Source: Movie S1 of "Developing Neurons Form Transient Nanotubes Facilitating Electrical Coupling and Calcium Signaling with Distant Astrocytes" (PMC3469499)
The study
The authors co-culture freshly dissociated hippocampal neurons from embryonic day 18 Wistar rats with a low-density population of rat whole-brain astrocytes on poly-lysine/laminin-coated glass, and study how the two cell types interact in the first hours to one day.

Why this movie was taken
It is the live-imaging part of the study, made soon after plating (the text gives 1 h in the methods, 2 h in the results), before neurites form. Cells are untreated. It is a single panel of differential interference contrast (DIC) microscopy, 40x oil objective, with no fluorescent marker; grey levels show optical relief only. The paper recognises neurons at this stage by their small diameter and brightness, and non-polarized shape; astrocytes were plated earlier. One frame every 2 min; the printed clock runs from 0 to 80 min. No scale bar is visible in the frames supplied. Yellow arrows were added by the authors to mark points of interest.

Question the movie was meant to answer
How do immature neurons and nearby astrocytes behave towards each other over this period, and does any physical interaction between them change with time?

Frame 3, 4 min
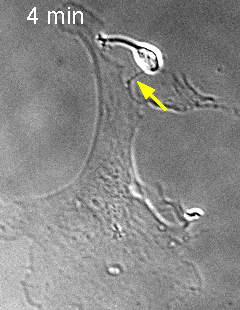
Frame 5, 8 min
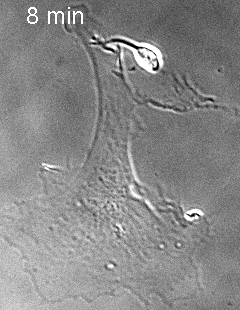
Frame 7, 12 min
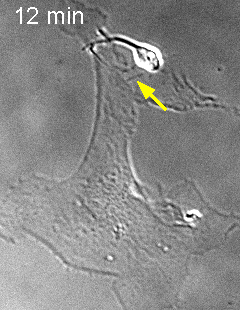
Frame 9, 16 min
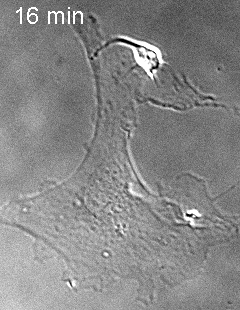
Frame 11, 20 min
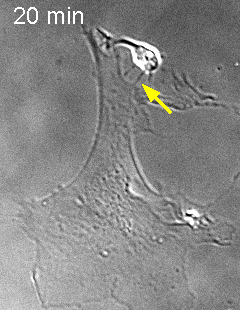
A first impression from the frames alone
Successive neuronal links keep landing at or crossing the same glass-fixed spot, the root of the side ridge. Seen: the 38-40 min link meets the hooked end of the ridge, the 42-46 min foot sits at or beside that end, the 60 min strand meets it, and from 64 min the long process crosses close to it. The neuron's body and the ridge stay put while the glial lamella is remodelled around them. Inference: the notes explain where links start (a hotspot on the neuron) but not why they end here. The ridge root may be an adhesive landing site, such as an anchored glial strand, a retraction-fibre bundle or deposited matrix, that captures exploring filopodia. Simple geometry is the main rival: it is the nearest raised object below a fixed body.

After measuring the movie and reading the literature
Two neuronal links meet one fixed glial ridge
In one young neuron, two of about ten thin extensions reached the inner end of a stationary ridge beside an astrocyte, about 4 µm apart, and one then moved past it, so this single movie cannot show whether the ridge is a preferred landing site.

Whether this ridge is a preferred landing site cannot be decided here: there is one neuron, no second movie, no adhesion marker, and only two extensions were long enough to reach it.

A young neuron sits a few micrometres from an astrocyte and keeps sending out thin extensions. The first reader noticed that several seemed to end at the inner end of a branched ridge on the glass, and proposed an adhesive landing site.

The ridge is real and fixed. It drifts with neighbouring strands and a debris speck. Once corrected, its inner end stays put and visible in all 41 frames while the astrocyte edge is remodelled.

Two of about ten extension episodes meet it. The first link (38-46 min) ends on the hooked tip, its foot steady from 40 min. The second meets the thicker part at 60-62 min. The feet are 4.1 µm apart, so they do not share one spot, and reading 38, 40 and 42-46 min as separate landings counts one link several times. After 64 min the second process moves on: its tip lies 4-7 µm from the hook and its crossing point slides about 3 µm.

Is the ridge favoured? Counting all episodes, no excess appears (2 of 10; P = 0.57-0.85), and early tips cluster on the left astrocyte edge. But that test is weak. The other eight episodes covered only 16-74% of the distance to the ridge. Among extensions long enough, both met it: chance 0.06-0.16 if any downward direction is allowed, 0.23-0.61 if extensions merely face the astrocyte. This speaks mildly against a purely geometric reading without establishing capture.

Geometry remains the simplest account. The astrocyte margin runs into the ridge in several frames, and the later, longer extensions emerge from the base of the soma pointing down at it. Nearness alone is insufficient, because the left margin is closer (3.9 against 5.5 µm); the direction of emergence is needed too. That the ridge is an astrocyte process or retraction fibre is inference. Cause and mechanism are untested.

The source paper's Fig. 1A comes from this movie and shows the same contacts. Its text reports links aimed at astrocytes and suggests secreted guidance, without mentioning the ridge; its other figures show other experiments. Raised pillars are known to orient the first sprout of hippocampal neurons, so capture would not be surprising. What is left as new is one remark about two contacts in one cell. A fair test needs many neuron-astrocyte pairs with and without ridges, blinded and length-matched endpoint mapping, and vinculin or N-cadherin labelling.

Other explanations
(1) Adhesive or topographic capture at the ridge (about 20%). For: 2 of 2 long enough extensions met it; K1 foot steady 40-46 min; K2 met the ridge before advancing; pillars orient first sprouts of hippocampal neurons (PMC3681759). Against: feet 4.1 µm apart; K2 slides and extends beyond. Untested: adhesion, matrix, N-cadherin.
(2) Diffusible guidance by the astrocyte, the authors' proposal (about 10%). For: visible ends mostly on the astrocyte-facing side. Against as the explanation here: predicts aiming at the astrocyte, not this point. Not separable from geometry in this movie.
(3) Crossing in projection without contact (about 5% for both contacts; more likely for K2 after 64 min). One DIC focal plane cannot settle it.
(4) Drift artefact (under 1%): ridge, strands and debris move together and were corrected.

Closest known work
Nearest: PMC3469499 (opened; source): same cells, same links, Fig. 1A shows the contacts. Left over as new: only the remark that two links met one fixed ridge, in one neuron.
PMC3681759 (opened, passages): first sprouts of round hippocampal neurons favour the pillar side (83-97%); growth-cone filopodia use pillars as anchoring points. Same: early hippocampal neuron and raised object. Differs: fabricated pillars touching the soma, many cells, no astrocytes.
PMC3788765 (opened, passages): hippocampal dendritic filopodia repeatedly and transiently touch one another, stabilised by ZO-1/nectin/cadherin. Differs: neuron to neuron, days in culture.
PMC13237313 (opened, passages; review): tethering and docking step, N-cadherin at contacts, S100A4 guidance. Differs: molecular, no fixed glial landing mark.
PMC5180355 (opened, passages): attached filopodia carry vinculin at tips, unlike nanotubes; a useful test, not the same result.
PMC3542613 (S100A4 direction): could not be opened.

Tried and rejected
Tracking the distal ridge was unreliable (correlation 0.53-0.78), so the strands and the debris dot were used. Soma tracking fails after 60 min because the soma changes shape. Uncorrected drift as the cause: rejected. One shared foot position for K1 and K2: rejected (4.1 µm). My first use of the all-episode null as evidence against capture: withdrawn as underpowered, since 8 of 10 episodes were too short to reach the ridge; the length-matched test is borderline and leaves the question open. 'Nearest raised object' as the whole explanation: rejected, the left margin is nearer.

